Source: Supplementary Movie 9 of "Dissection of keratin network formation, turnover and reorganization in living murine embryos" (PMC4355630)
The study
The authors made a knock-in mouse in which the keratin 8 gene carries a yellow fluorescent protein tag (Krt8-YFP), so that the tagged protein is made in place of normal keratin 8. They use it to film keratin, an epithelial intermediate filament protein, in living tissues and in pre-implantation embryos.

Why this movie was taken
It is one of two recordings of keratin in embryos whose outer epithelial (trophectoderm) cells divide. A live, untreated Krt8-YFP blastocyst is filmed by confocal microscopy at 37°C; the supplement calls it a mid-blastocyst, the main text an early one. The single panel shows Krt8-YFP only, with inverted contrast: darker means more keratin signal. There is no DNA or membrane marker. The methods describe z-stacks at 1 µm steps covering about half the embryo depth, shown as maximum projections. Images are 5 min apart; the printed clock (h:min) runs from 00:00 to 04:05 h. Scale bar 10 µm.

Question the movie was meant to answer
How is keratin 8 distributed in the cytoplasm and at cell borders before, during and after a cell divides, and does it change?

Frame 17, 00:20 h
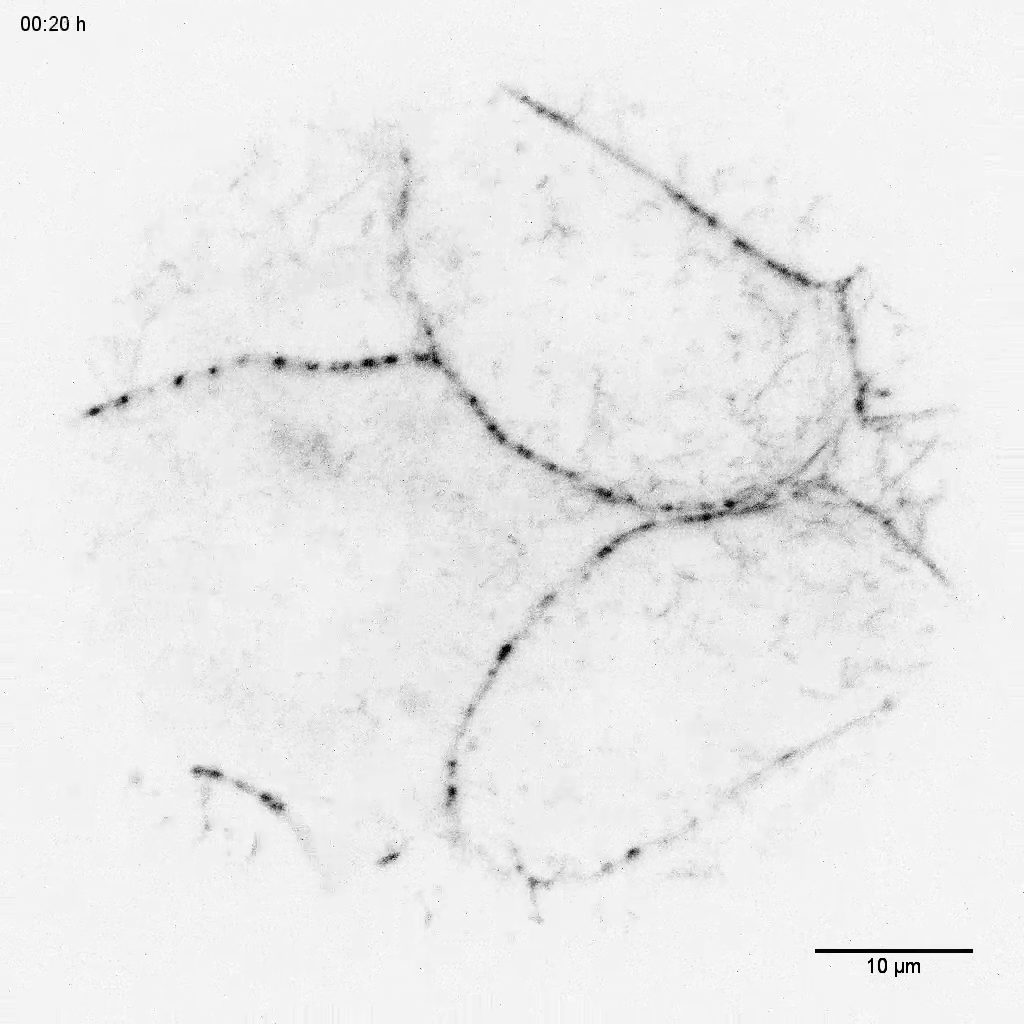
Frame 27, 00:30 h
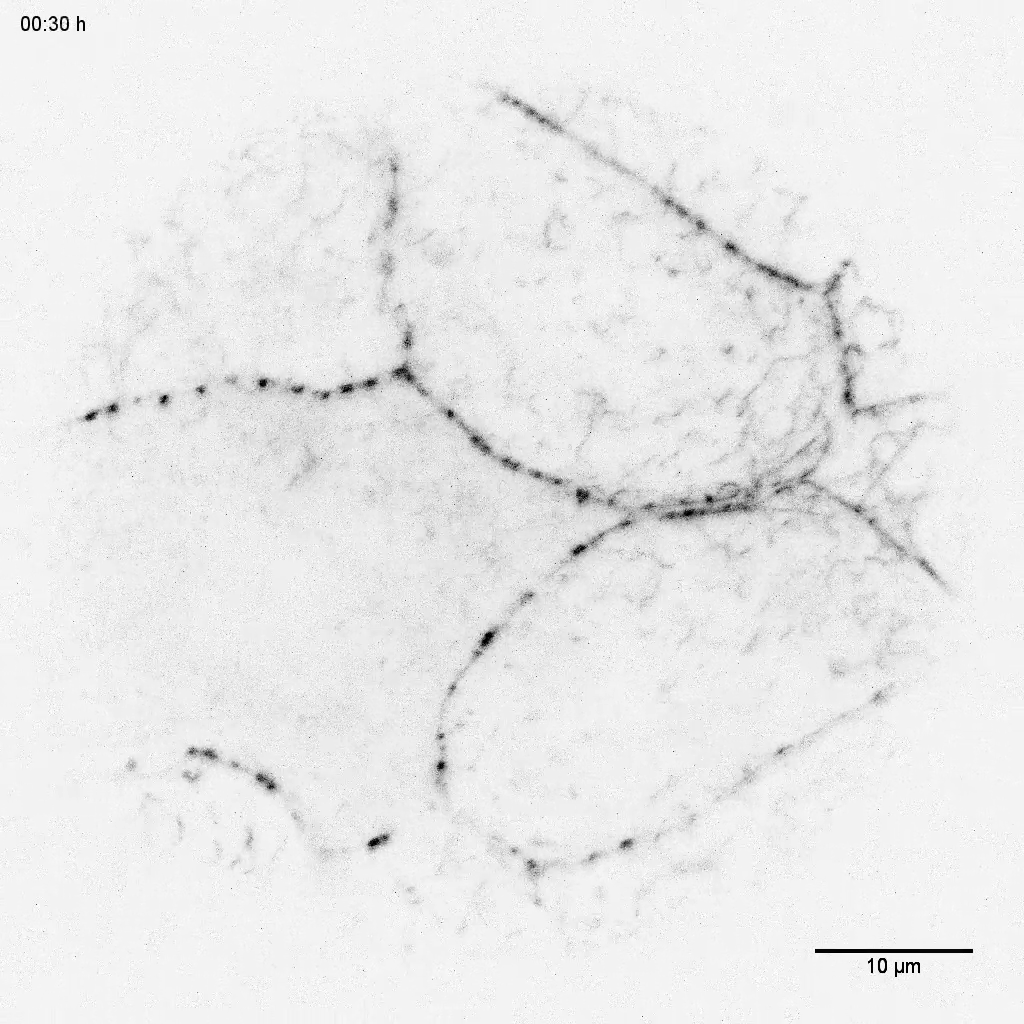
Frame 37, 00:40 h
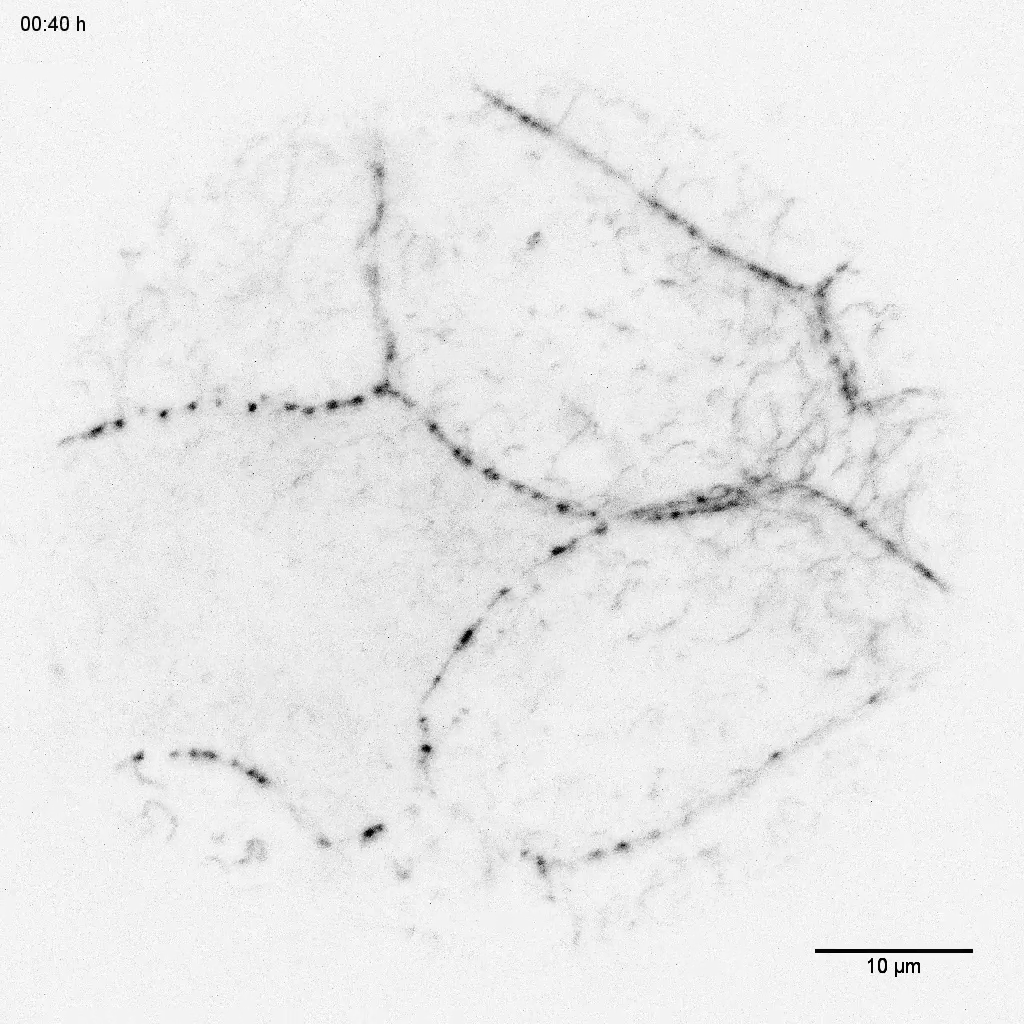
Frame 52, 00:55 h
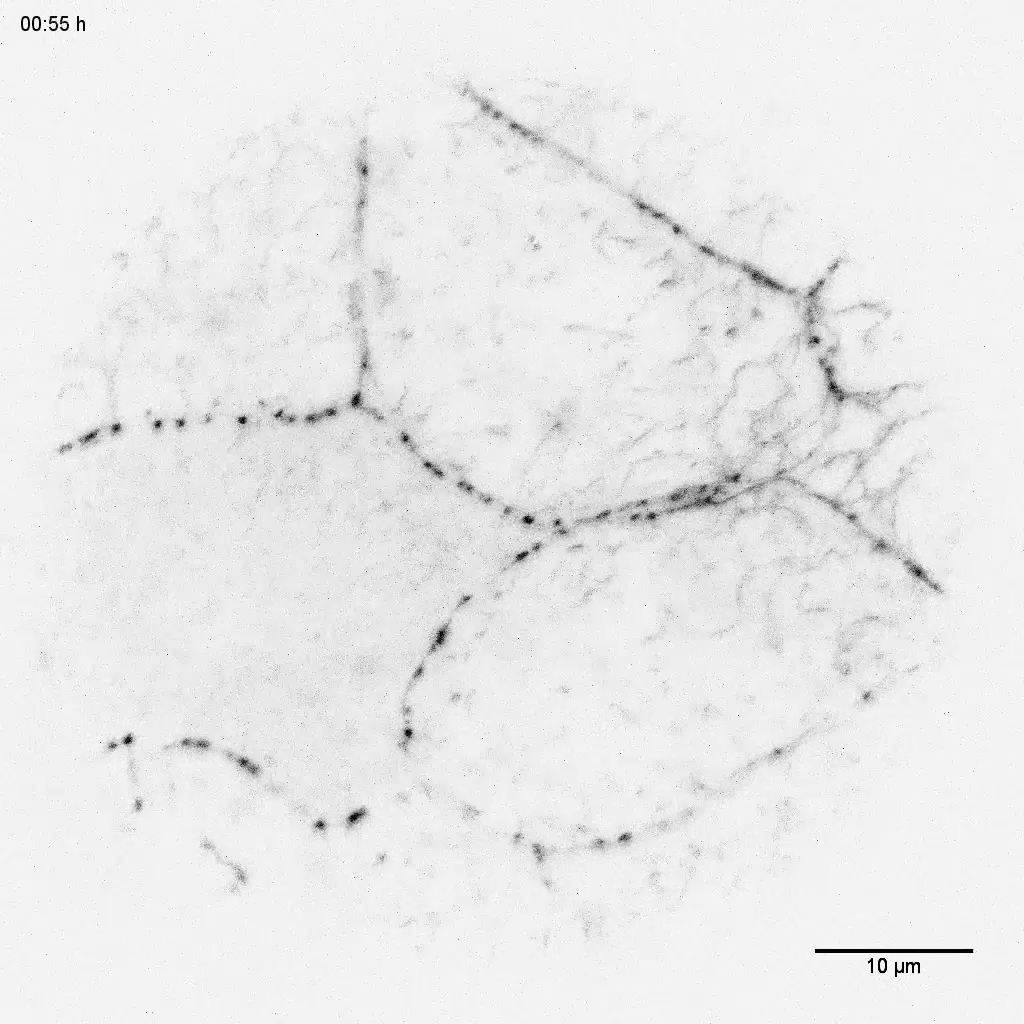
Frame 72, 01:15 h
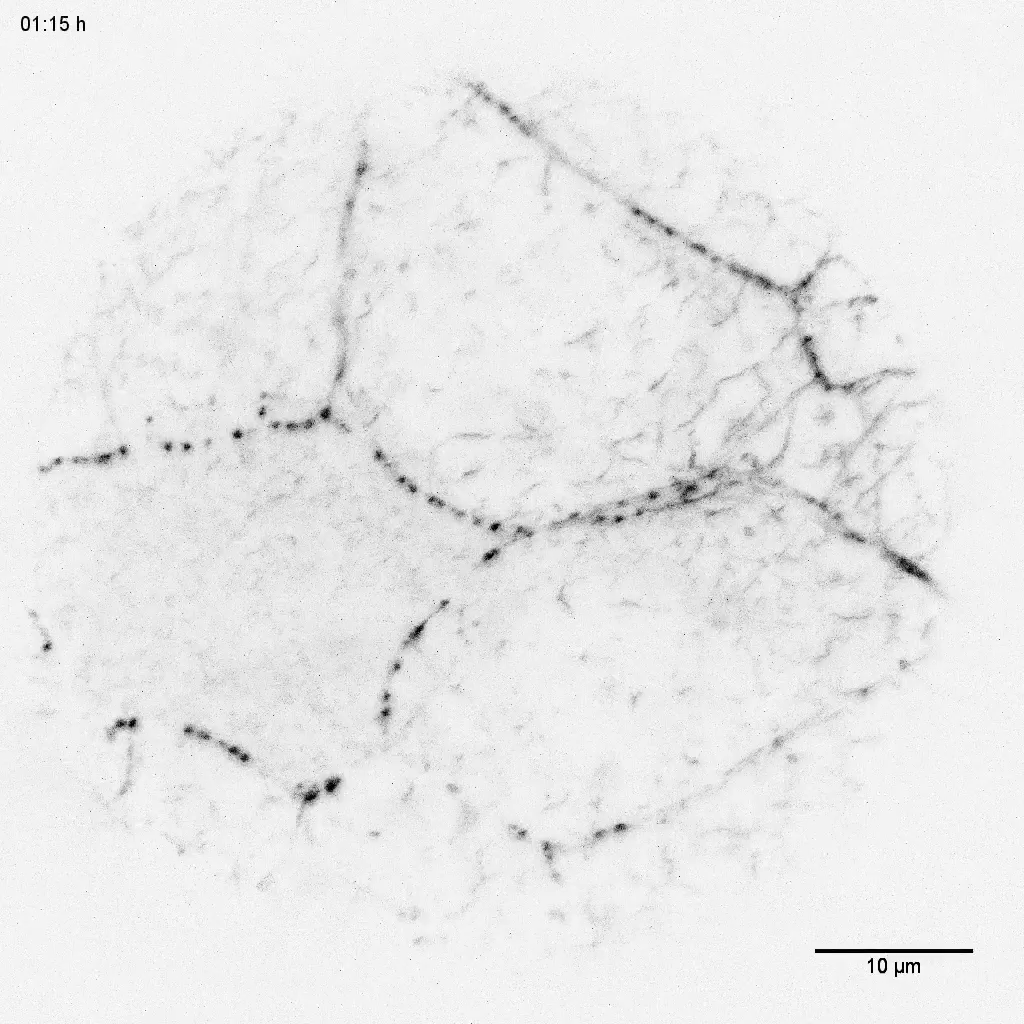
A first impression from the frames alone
Border beads persist through mitosis while the keratin links between them fade and return. Seen: from about 00:20 h the stretches between Krt8-YFP beads thin until the upper border is a row of separate dots at 00:45-01:15 h. Beads remain in order, and links return along the right-hand borders by about 02:00-02:45 h. A distant border stays more continuous. Inference: anchored keratin resists the mitotic signal that dissolves connecting and cytoplasmic filaments, so two keratin pools in one cell are regulated separately. Links on the neighbour's side could also be lost, which would make this partly a neighbour response. Tilting of the border during rounding is the main alternative.

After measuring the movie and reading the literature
Keratin between junction dots fades during one division
In one dividing outer cell of one mouse embryo, bright keratin dots along its edges largely stay while much of the thin keratin between them fades and partly returns, but in a second movie only one of three edges of dividing cells broke up into dots.

What speaks against a general claim comes first. In Movie 10, the only other division movie, two of three measured borders of mitotic cells keep or gain keratin between their dots; only the border between two mitotic cells breaks into dots. Resampling Movie 9 to Movie 10's scale still reveals its own loss, so coarse sampling is not the reason, although Movie 10 is an older embryo with thicker, partly saturated borders. The z-stacks that would settle tilt are not available.

In Movie 9 the finding holds for one cell. Keratin 8 sits along trophectoderm borders as dots joined by thin strands; the paper shows dots matching desmoplakin in fixed embryos. On the upper border nine dots keep their order from 0 to 75 min and dim by 28%, while signal in the widest gaps falls by 63%. Gap minima between tracked dots fall by 48-61% on three of three borders of the dividing cell, against 13% on the distant border. A neighbour-neighbour border at the same corner is flat. Links return over about an hour after the furrow, to about 60% and 90% of the start on two of two borders that can be followed.

The contrast with the control is not always large. The distant border loses 23-34%, mostly in its links. Summed per length, the upper-right and lower-right borders lose only about 35%. Much of the upper-right loss is one gap near the corner. Automatic tracking kept just 3 of 12 lower-right dots, so persistence is best shown on the upper border.

Bleaching and stretching are excluded. Tilt is disfavoured because the inter-bead band narrows while losing signal, but the embryo does shift early. Movie 7, without division, shows no selective loss in four borders; one dims in dots and links together.

I read this as different stability of anchored and connecting keratin in this division, about 55% likely. Mitotic signalling, two regulated pools and any neighbour response are untested.

The source paper already states that dots persist through mitosis but not that links fade and return; Fig. 7c starts after the loss. Interdesmosomal strands in this mouse and a separable keratin rim in MDCK cells are known. What is left is a modest, single-cell extension worth checking in the original stacks.

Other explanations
1. Border tilt or depth change during rounding, about 18% as main cause. For: early shift, bead row shortens 37%, projections only. Against: inter-bead width narrows (upper 0.96 to 0.64 um, upper right 0.83 to 0.70 um FWHM) and signal within +/-0.6 um falls 779 to 371 and 966 to 412, where a leaning sheet should spread. Not excluded without z-stacks.

2. Embryo-wide dimming or ordinary fluctuation, about 17% as main cause and a likely contributor. For: the distant border loses 23-34%, selectively in links, so summed loss per length on the upper-right and lower-right borders exceeds it only modestly. In Movie 7 one border lost about 23% in 35 min, but its beads dimmed too, 193 to 133. Against: gap minima and the upper border differ clearly; the neighbour border is flat.

3. Links condense into beads, about 5%. Beads do not brighten on the upper and upper-right borders, but tracked lower-right beads rise 165 to 185, and saturation hides gains.

4. Stretch dilution, about 2%: upper and lower-right tracked beads move closer; upper-right span stays near 8 um until 75 min.

5. Bleaching or rescaling, about 1%.

Side question, undecided: whether the neighbour also loses links. Upper loss above half would suggest it if the two cells contribute equally and display is linear; neither is known. Movie 10 points the other way.

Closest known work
Nearest: PMC4355630 (source, opened): same movie; dot persistence in mitosis stated. Left as new: the inter-dot loss and partial return, measured in one cell.
PMC7010626 (Moch 2019, opened in part): same mouse; dots joined by subcortical filaments, pearls-on-a-string, and a rim linking desmosomes in HaCaT. Same structures; the word search found no mitosis passage.
PMC8932528 (plectin and keratin rim in MDCK; opened by keyword): rim is lost without plectin while distorted desmosomes remain, so rim and desmosome are known to be separable; mitosis is mentioned only for vimentin.
PMC9577410 (opened by keyword): rim and spokes; the hits shown were not about mitosis.
PMC9751397 (opened by keyword): K8 reporter embryo; division only via cited asymmetric keratin inheritance.
PMC6744490 (abstract only): vimentin moves to the mitotic cortex; different filament.
From memory, untested leads: older work that epithelial cells keep desmosomes and some attached keratin while cytoplasmic keratin disassembles in mitosis.

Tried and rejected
Minimum between detected beads alone: noisy, replaced by quartiles and tracked gaps. Automatic bead tracking failed on the neighbour border (1 of 3 beads) and lost most lower-right beads (3 of 12 kept). Bleaching, rescaling and stretching rejected. Neighbour cytoplasm texture is not a clean control: the lower neighbour also dips, 4.35 to 1.62 by 20 min, so early particle loss in the dividing cell may be partly movement or focus. Movie 10 low-sampling explanation tested and rejected; saturation and thicker borders there remain. A faint upper-right border in Movie 10 was viewed, not measured; already dotted before the labelled mitoses. The two membranes are not resolved, so dividing-side and neighbour-side links were not separated. Searches found no report of inter-desmosome keratin loss in mitosis.

